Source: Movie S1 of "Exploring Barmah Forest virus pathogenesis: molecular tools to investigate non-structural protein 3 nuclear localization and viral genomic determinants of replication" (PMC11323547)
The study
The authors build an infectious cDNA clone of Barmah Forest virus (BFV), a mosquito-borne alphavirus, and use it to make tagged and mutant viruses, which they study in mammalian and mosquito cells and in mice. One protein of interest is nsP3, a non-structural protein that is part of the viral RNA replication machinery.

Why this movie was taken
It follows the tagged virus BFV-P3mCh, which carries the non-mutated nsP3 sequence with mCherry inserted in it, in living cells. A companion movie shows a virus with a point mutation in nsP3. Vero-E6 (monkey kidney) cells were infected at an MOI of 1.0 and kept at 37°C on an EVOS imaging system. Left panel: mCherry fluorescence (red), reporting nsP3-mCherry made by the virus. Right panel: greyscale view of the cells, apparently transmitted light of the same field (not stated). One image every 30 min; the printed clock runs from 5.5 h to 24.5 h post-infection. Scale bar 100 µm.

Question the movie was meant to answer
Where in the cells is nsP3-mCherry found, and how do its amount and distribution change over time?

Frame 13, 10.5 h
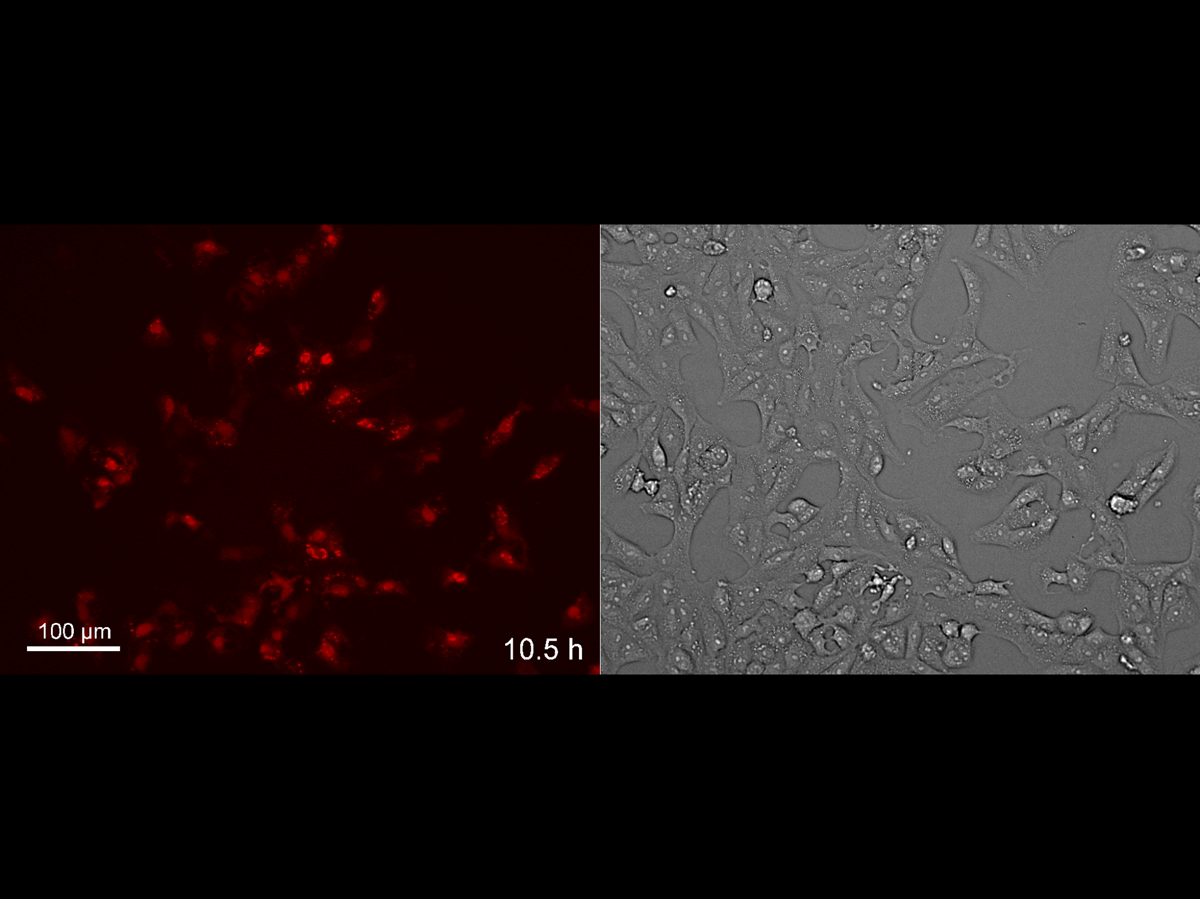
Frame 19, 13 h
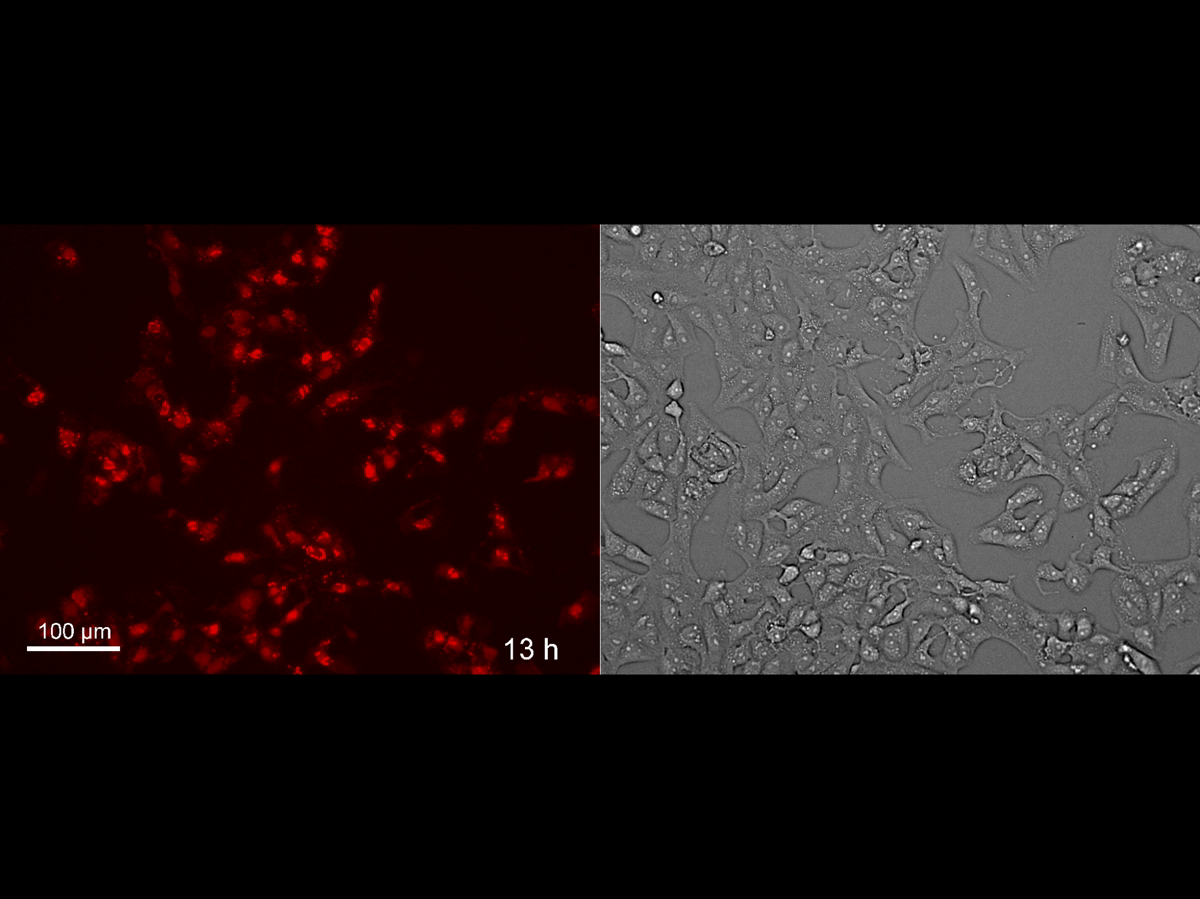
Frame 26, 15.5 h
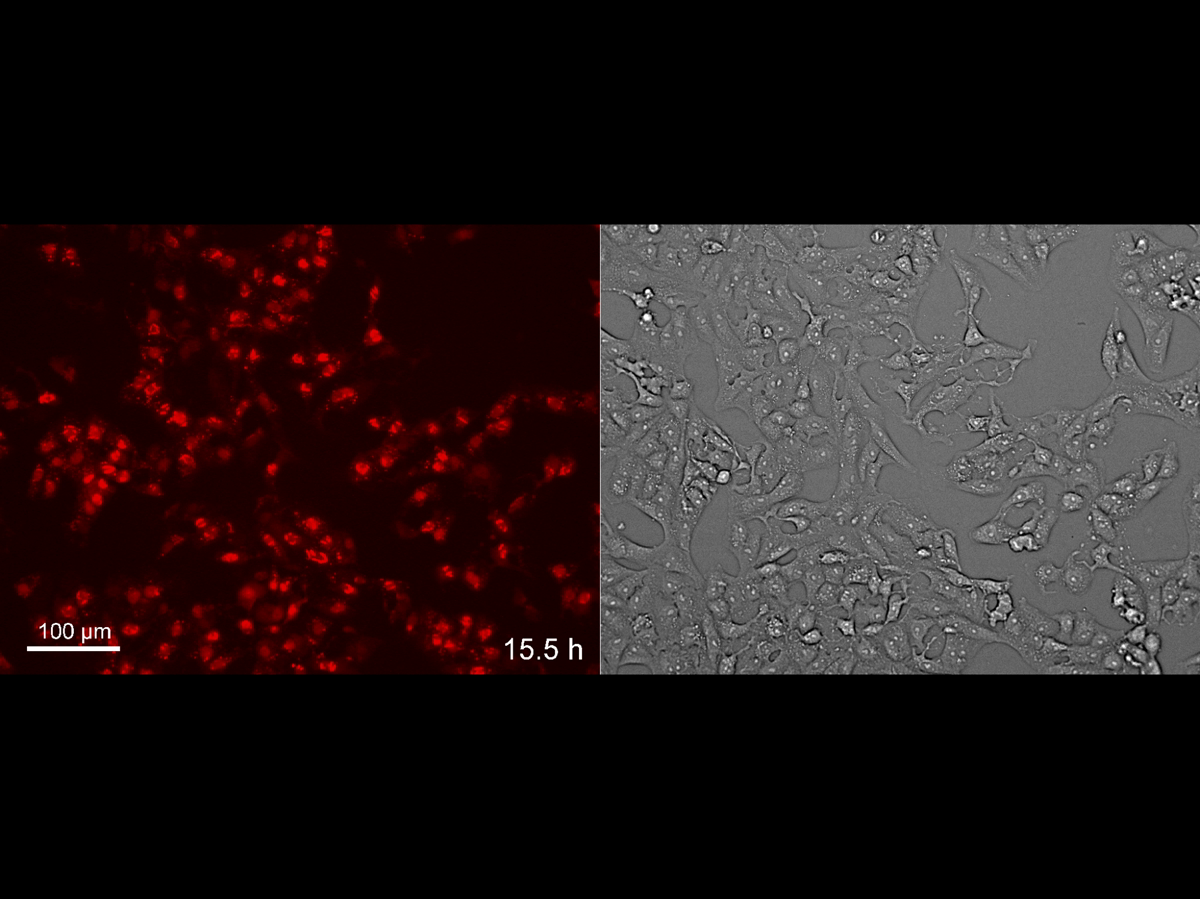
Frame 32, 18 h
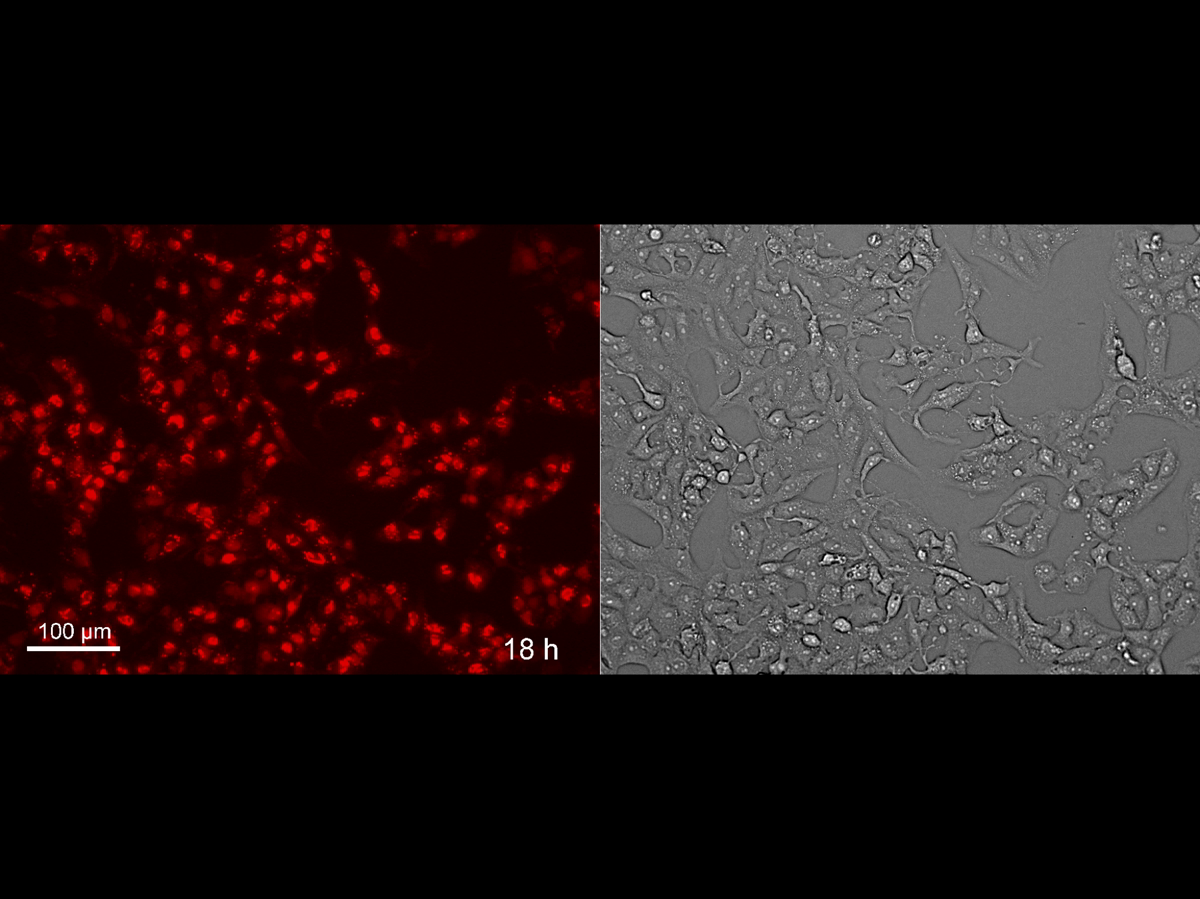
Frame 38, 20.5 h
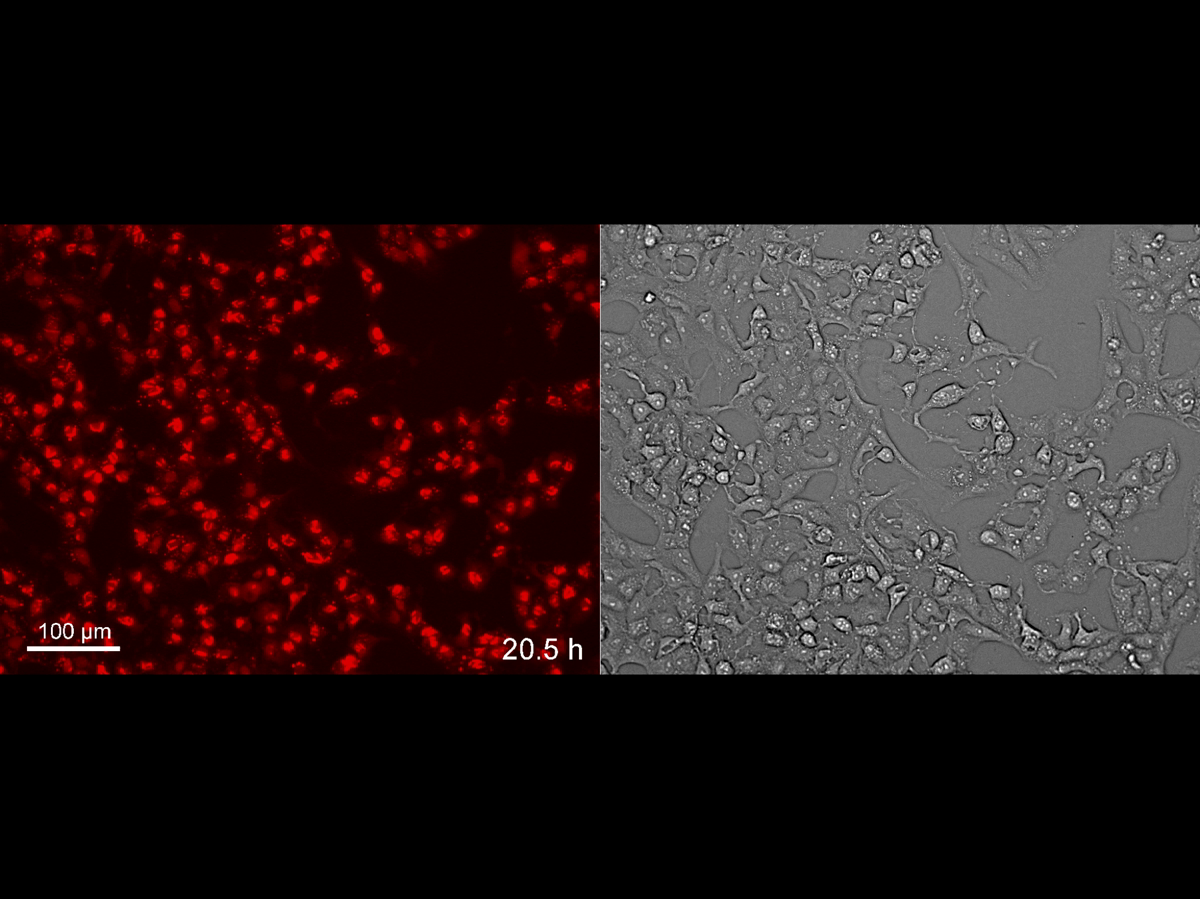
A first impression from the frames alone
Nuclear nsP3 condenses into rings, horseshoes and face-to-face bars around the nucleolus. Frames show evenly filled central signals becoming rings (about 12 to 13 h), then horseshoes and paired bars with a dark slit that last for hours. One horseshoe persists from about 18.5 h to 24.5 h. The same few shapes recur in many cells, so nsP3 probably assembles against a nuclear landmark or forms an elongated polymer, instead of clumping at random. Alphavirus RNA replication is cytoplasmic, and chikungunya nsP3 is known to build tubular assemblies in cytoplasm; a comparable intranuclear polymer is my inference. The widefield image cannot exclude material lying in folds of the nuclear envelope. The focus seems to sharpen between 12 and 12.5 h, which may exaggerate the first rings, but later conversions (16 to 18 h) do not depend on that shift.

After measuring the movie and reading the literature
Viral nsP3 condenses into bars inside cell nuclei
In about half of the sampled cells infected with a tagged Barmah Forest virus, the viral protein nsP3 first fills the nucleus evenly and a few hours later gathers into bars, horseshoes or rings that can last for hours.

The tests that would settle mechanism cannot be run on this movie: it has no nuclear-envelope, DNA or nucleolar stain, no photobleaching and no untagged protein. My shape counts are by eye, and my automatic contrast score is not specific to bars.

Barmah Forest virus copies its RNA in the cytoplasm, yet in mammalian cells its protein nsP3 also enters the nucleus. The authors use the movie to show that entry. What they do not describe is what follows.

Newly filled nuclei are even discs. Later, 16 of 30 randomly drawn tracks show bars, V shapes, paired bars, horseshoes or rings; the other 14 are irregular or end as compact blobs. Central contrast doubles (0.055 to 0.110, up in 81% of 161 nuclei). Among 148 tracks that began smooth, 115 coarsened, with a similar delay whether they lit up early or late. That delay is 2.5 to 4.5 h depending on threshold. Focus sharpens at 12-12.5 h, but only 7 of the 115 changes fall there. Each nucleus keeps a recognisable pattern for hours.

In the import-dead mutant I saw no nuclear bars. Its tracked spots are granular from the start and do not coarsen overall (up in 50% of 284), but 14 of its 29 smooth starters also crossed my threshold, so cytoplasmic granules can mimic the score. An elongated-object count was higher in the mutant and was dropped.

The dark slit often holds the bright transmitted-light spot expected of a nucleolus. Red there is 8% lower in old nuclei and 3% in young ones, but a one-pixel shift cuts the old value to 2%. That suggests avoidance, not building against the nucleolus.

Confocal figures support a location inside the nucleus: patches with holes in Vero and short rods filling one of two mouse fibroblast nuclei in Fig S1, not remarked on in the text or legend I read. That the movie's bars are the same rods is inference. EGFP-nsP3 alone looks diffuse in U2OS nuclei, so infection, time or tag may matter, and shrinking cells add compact blobs.

Chikungunya nsP3 rods in cytoplasm (PMC5515888) and Rift Valley fever NSs filaments in nuclei (PMC13012112) are known. Left as new is the time course of nsP3 coarsening inside nuclei: a new case of a known kind, partly visible in the source.

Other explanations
1. Focus change: rejected as main cause. Sharpness jumps at 12-12.5 h (2.49 to 3.10), but 7 of 115 transitions fall there.
2. Saturation or brightness: disfavoured; little clipping and contrast rises at matched brightness, weakly in the brightest class.
3. Cell rounding, nuclear shrinkage or death: contributes, about 15% as main cause. Signal area falls from about 168 to 105 px and many late nuclei are compact; bars in still-flat cells argue against it (track 170).
4. Cytoplasmic granules over the nucleus or envelope folds: about 10%. Granules do inflate the contrast score (14 of 29 smooth mutant tracks). Bars are absent by eye in K1651D and confocal shows overlap with DAPI. A lamin stain is needed.
5. Passive exclusion from the nucleolus in diffuse protein: about 15% as sufficient; explains some slits and rings, a weak deficit exists in young nuclei, but not discrete bars.
6. mCherry-driven aggregation (a cause of the assembly, not an alternative to it): cannot be excluded.
7. nsP3 coating a host structure (chromatin domains, speckles, actin rods; also not exclusive): open, no marker.

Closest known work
Nearest, PMC11323547 (source, opened): same virus; nuclear nsP3 reported, rods pictured in one MEF nucleus without comment. Left as new: the even-to-coarse time course in living Vero cells, its delay and its persistence.
PMC5515888 (opened): CHIKV SNAP-nsP3 makes rod-like structures and granules in cytoplasm of HuH-7 cells; same protein family and shape, other compartment.
PMC13012112 (opened): Rift Valley fever virus NSs filaments in nuclei of live cells, linear or circular outlines; another virus and protein.
PMC7905232 (opened, passages): transfected BFV nsP3 is cytoplasmic granular and/or nuclear diffuse, and exclusively nuclear without G3BP; no bars in passages read.
PMC5601994, PMC7329897 (abstracts only): NSs nuclear filaments and amyloid fibrils.
PMC10433958 (abstract only): CHIKV nsP3 interacts with nucleolar NPM1.
CHIKV tubular nsP3 assembly named by the first reader: not found in three searches, unverified.

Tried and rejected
Elongated-object count: not discriminating; more objects in K1651D (111 vs 38 at 24.5 h).
Whole-mask texture: overall CV barely changed (about 0.18), high-pass 0.115 to 0.15; replaced by a fixed central disc.
The central-disc measure in the mutant: no population rise, but 14 of 29 smooth starters crossed, so it is not bar-specific.
Lag is not a fixed 3 h: 2.5-4.5 h by threshold.
Red around all bright transmitted-light dots was confounded by dot position; cross-correlation gave -0.03 vs +0.05 shuffled; the same-radius test shrinks from 8% to 2% with a 1-px shift.
Focus change tested and rejected.

